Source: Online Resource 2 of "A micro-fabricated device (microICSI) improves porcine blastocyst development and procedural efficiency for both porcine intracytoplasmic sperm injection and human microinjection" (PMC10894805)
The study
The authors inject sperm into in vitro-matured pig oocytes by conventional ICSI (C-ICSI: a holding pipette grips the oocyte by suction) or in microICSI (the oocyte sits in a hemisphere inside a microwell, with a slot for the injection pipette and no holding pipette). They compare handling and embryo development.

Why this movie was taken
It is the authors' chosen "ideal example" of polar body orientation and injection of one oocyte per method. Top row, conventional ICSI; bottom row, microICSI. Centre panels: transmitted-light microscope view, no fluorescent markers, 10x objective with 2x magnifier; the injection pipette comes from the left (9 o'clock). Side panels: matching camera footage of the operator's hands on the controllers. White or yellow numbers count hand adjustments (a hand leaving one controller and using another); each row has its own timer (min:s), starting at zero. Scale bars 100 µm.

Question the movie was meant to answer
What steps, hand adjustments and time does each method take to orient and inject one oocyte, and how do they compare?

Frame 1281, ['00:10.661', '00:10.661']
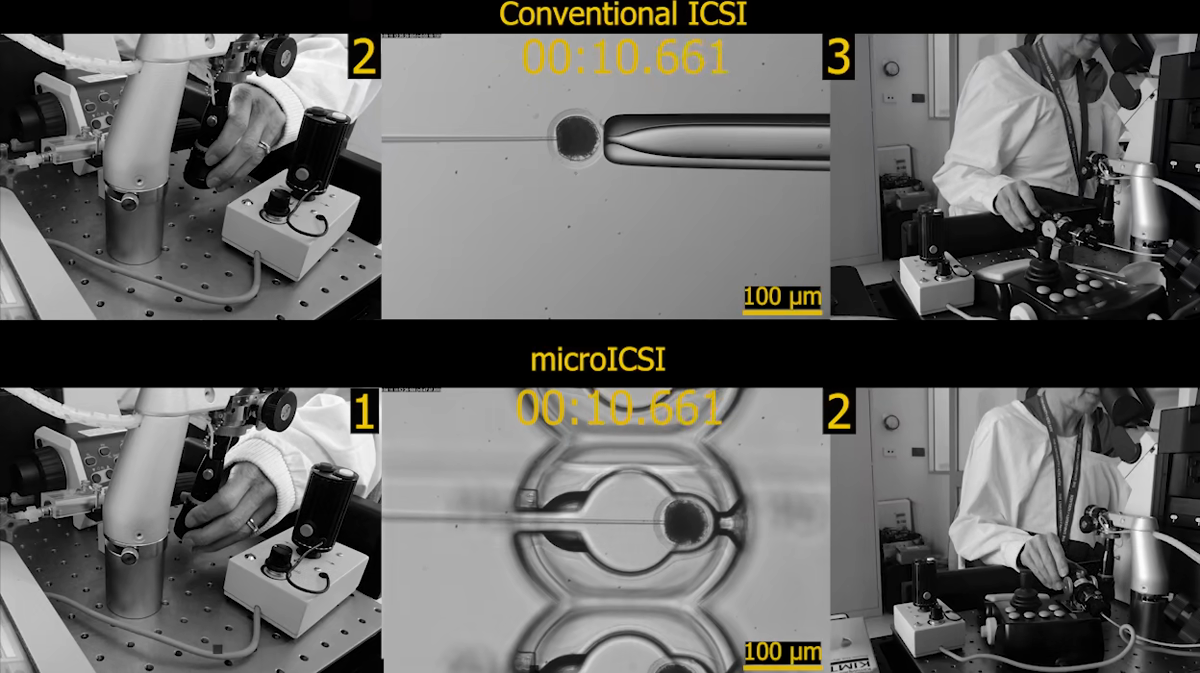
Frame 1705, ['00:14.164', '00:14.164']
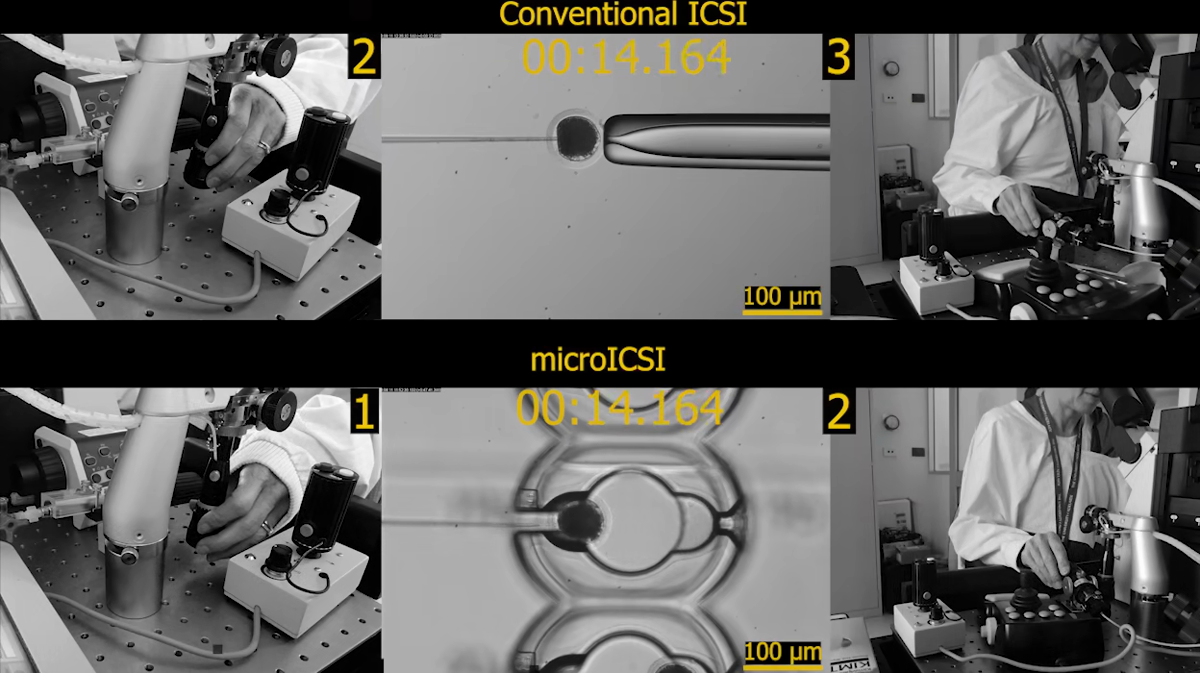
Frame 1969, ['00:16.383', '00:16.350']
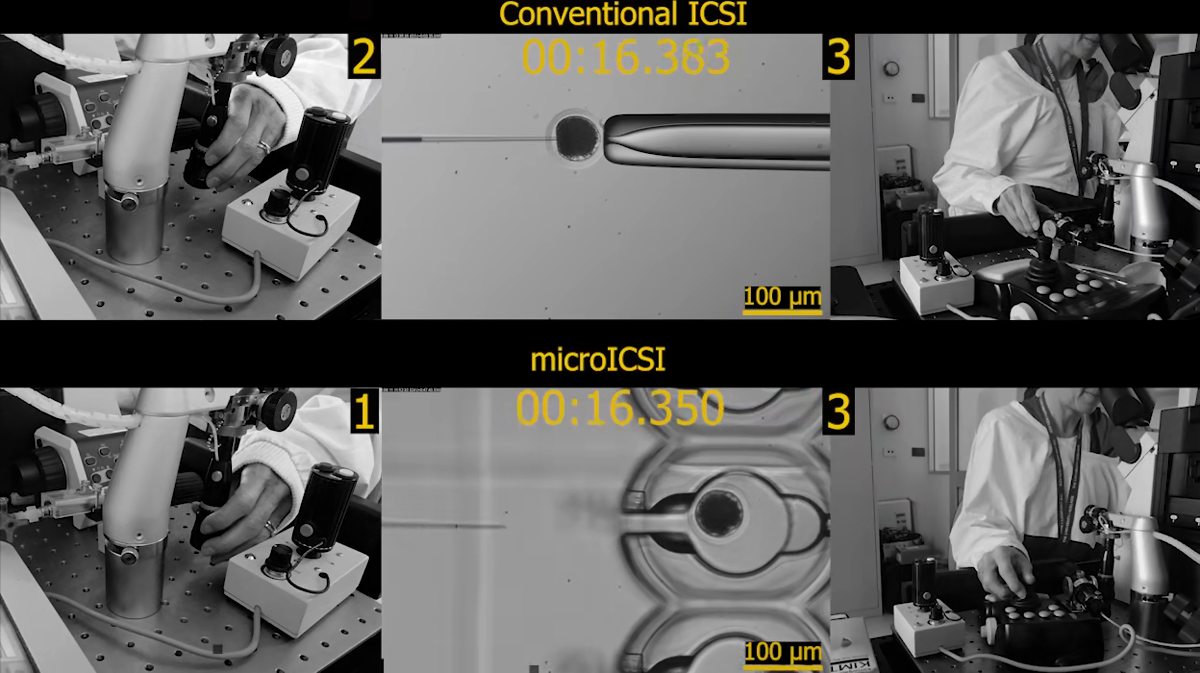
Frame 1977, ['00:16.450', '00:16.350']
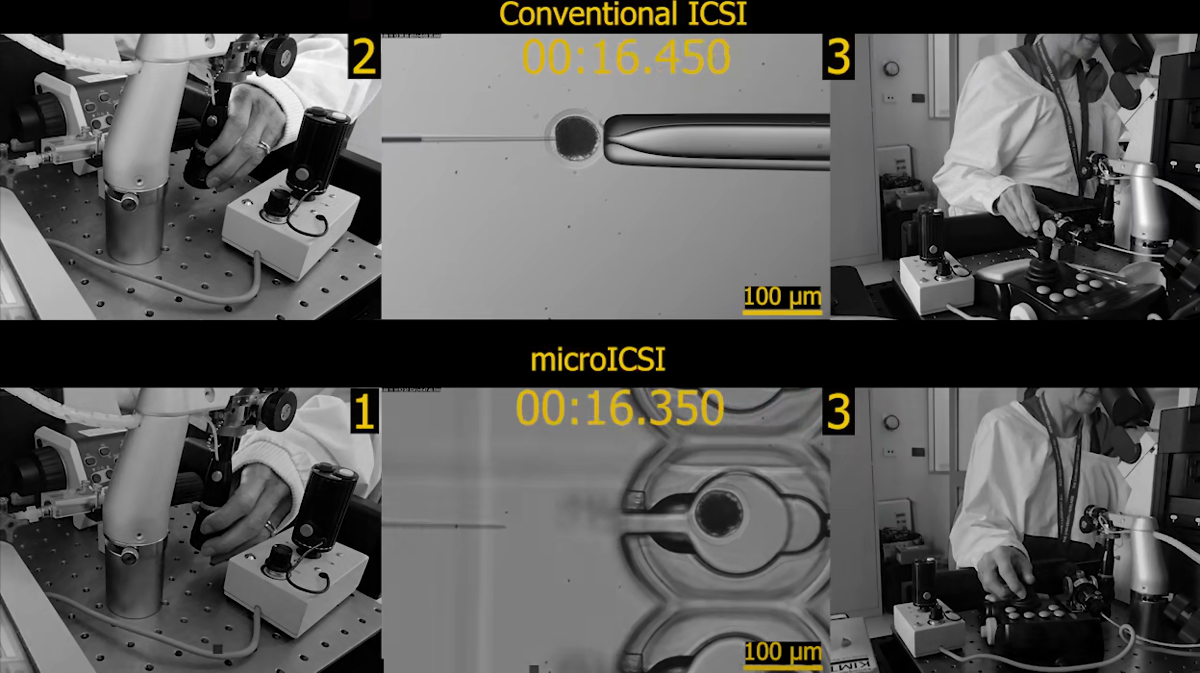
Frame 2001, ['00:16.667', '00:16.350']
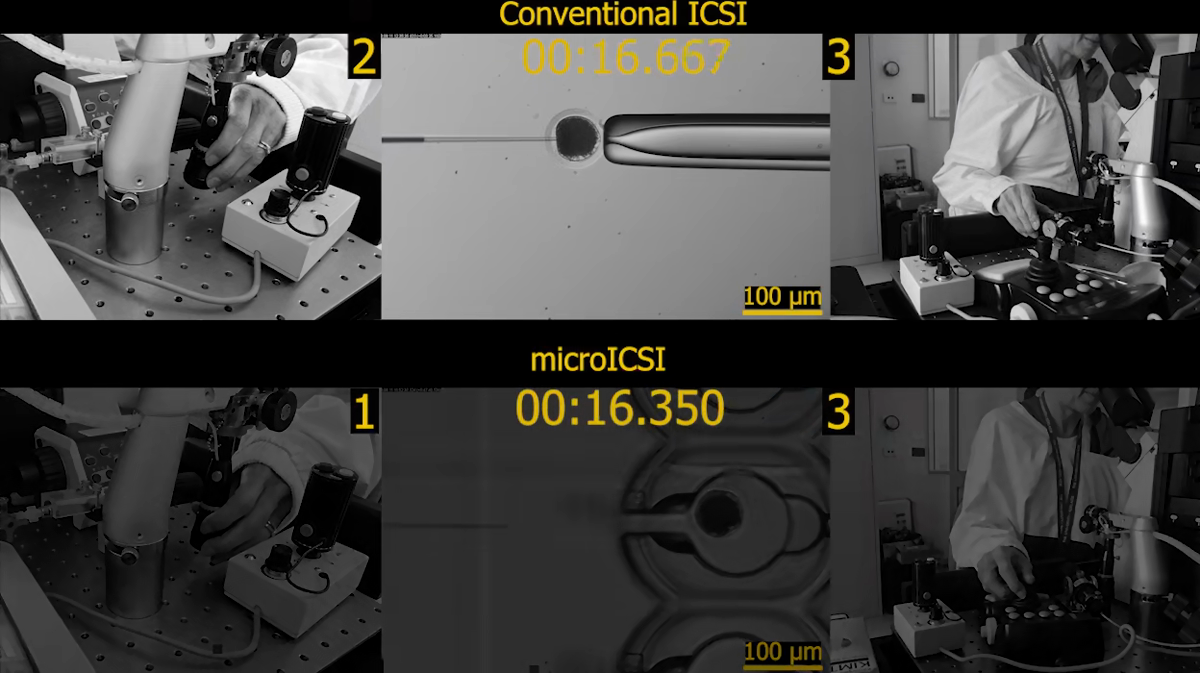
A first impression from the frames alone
The well resists pushing but not pulling: the lodged oocyte rides the needle out of its pocket and is slowly stripped at the slot. The cell travels nearly two diameters with the shaft, presses against the slot shoulders by about 12.1 s, and is free of the tip only near 14.1 s. Withdrawal thus takes about 3.4 s, whereas the suction-held oocyte hardly travels and the needle clears it in roughly 1.5 s. This is a mechanical load specific to the device: axial pull plus slot contact after the membrane has probably been opened. Adhesion of zona and oolemma to the shaft is the inferred grip. The cost to spindle or cortex is unknown.

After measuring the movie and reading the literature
Injected egg follows the needle to the slot
In all three filmed injections in the suction-free well, the egg (two pig, one human) was carried back with the withdrawing needle until it stopped at the narrow slot, a release step that the authors' protocol largely describes.

Untested first: no force, pressure, spindle or cortex was recorded, so grip and harm are inferences.

The oocyte does leave its pocket with the needle. In the microICSI row of OR2 it sits still until about 10.6 s. It then travels 108 px, about three ooplasm widths or two whole-oocyte diameters, in about 1.5 s, and stops where the well narrows into the injection slot. It stays there while the needle slides out; the tip is seen free at 13.8-13.9 s. The needle then re-advances and the oocyte returns to the middle of the well.

This happens in 3 of 3 filmed microICSI injections: OR2, OR3 (pig, about 118 px) and OR4 (human, which stays lodged in the slot after the needle has left the well). It happens in 0 of 3 conventional injections, where the held oocyte moves 0-1 px axially. It also happens in 0 of 5 OR7 wells seen at needle departure, where oocytes are turned but not pierced. The ride goes with an embedded needle and no grip from behind.

Suction is unlikely, but on one injection only. In OR2 the liquid boundary inside the needle moves forward as the oocyte starts backward, and later retreats less than the oocyte, so fluid was moving toward the tip. No boundary was found in OR3, and OR4 was not measured. Shaft friction or adhesion is the inferred grip.

The stronger reading, a harmful or characteristically slow load, is not supported. Width shows no flattening in the one cell measured, a weak test. The 3.4 versus 1.5 s comparison is one operator-paced pair; I get about 3.2 and 1.7 s, and conventional retraction is nearer 2.4 s in OR3 and OR4. Fig. 6 shows similar survival, fragmentation and cleavage and more blastocysts with microICSI, which does not exclude a small masked cost.

The source paper largely has it. Its Methods state that the pipette is drawn back through the slot, easing it from the oocyte, before the oocyte is pushed back to the middle of the well. Drag distance and stripping time are not reported. The problem is also known elsewhere: snug Ciona wells are praised because the needle could be removed without dragging the egg out.

The OR2 scale bar disagrees nearly two-fold with Fig. 1d and OR7 for the same well, so cell diameters are the safer unit. Low interest: real, repeatable, and part of the procedure.

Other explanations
1. Needle suction carries the cell. Against, in 1 of 1 injection where it could be read: the meniscus advances toward the tip at drag onset and later retreats less than the cell. Untested in OR3 and OR4. About 0.1.
2. Harmful load on spindle or cortex. Untested directly. Against: no width change (1 cell); Fig. 6 shows survival, fragmentation and cleavage not different from C-ICSI and a higher blastocyst rate, though a small cost could be masked. About 0.05.
3. Stage motion. The well is stationary in OR2 and OR3 during the ride. In OR4 the stage moves later. Rejected.
4. 'Withdrawal is slower because of the slot'. Weak: operator-paced. Conventional retraction is about 1.7 s in OR2 but roughly 2.4 s in OR3 and OR4. MicroICSI about 3.2 s in OR2; not timed precisely in OR3 and OR4. Fig. 3 times whole injections, not withdrawal.

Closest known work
PMC10894805 (source, opened): same device, slot-assisted release and push-back in Methods; only the measured distance and duration are additional here.
PMC3855702 (opened): agarose microwells for Ciona eggs from 3D-printed moulds; in snug wells the needle 'could be removed without dragging the egg from the well'. Same problem of drag on withdrawal; those wells retain the egg, this one does not.
PMC9365896 (keyword passages only): predecessor Pod/Garage for mouse oocytes; the Garage caps the Pod so the oocyte cannot exit; no dragging mentioned in the passages returned.

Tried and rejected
First meniscus and cell-edge tracking used the wrong rows or caught the well wall; redone in a check. Ooplasm height near the slot is contaminated by the dark wedge. Template tracking in OR4 microICSI fails after about frame 1985 (r about 0.5), so frames were judged by eye. OR3 match at the slot is modest (r about 0.6), so 118 px is approximate. Meniscus search in OR3 microICSI found no dark segment.

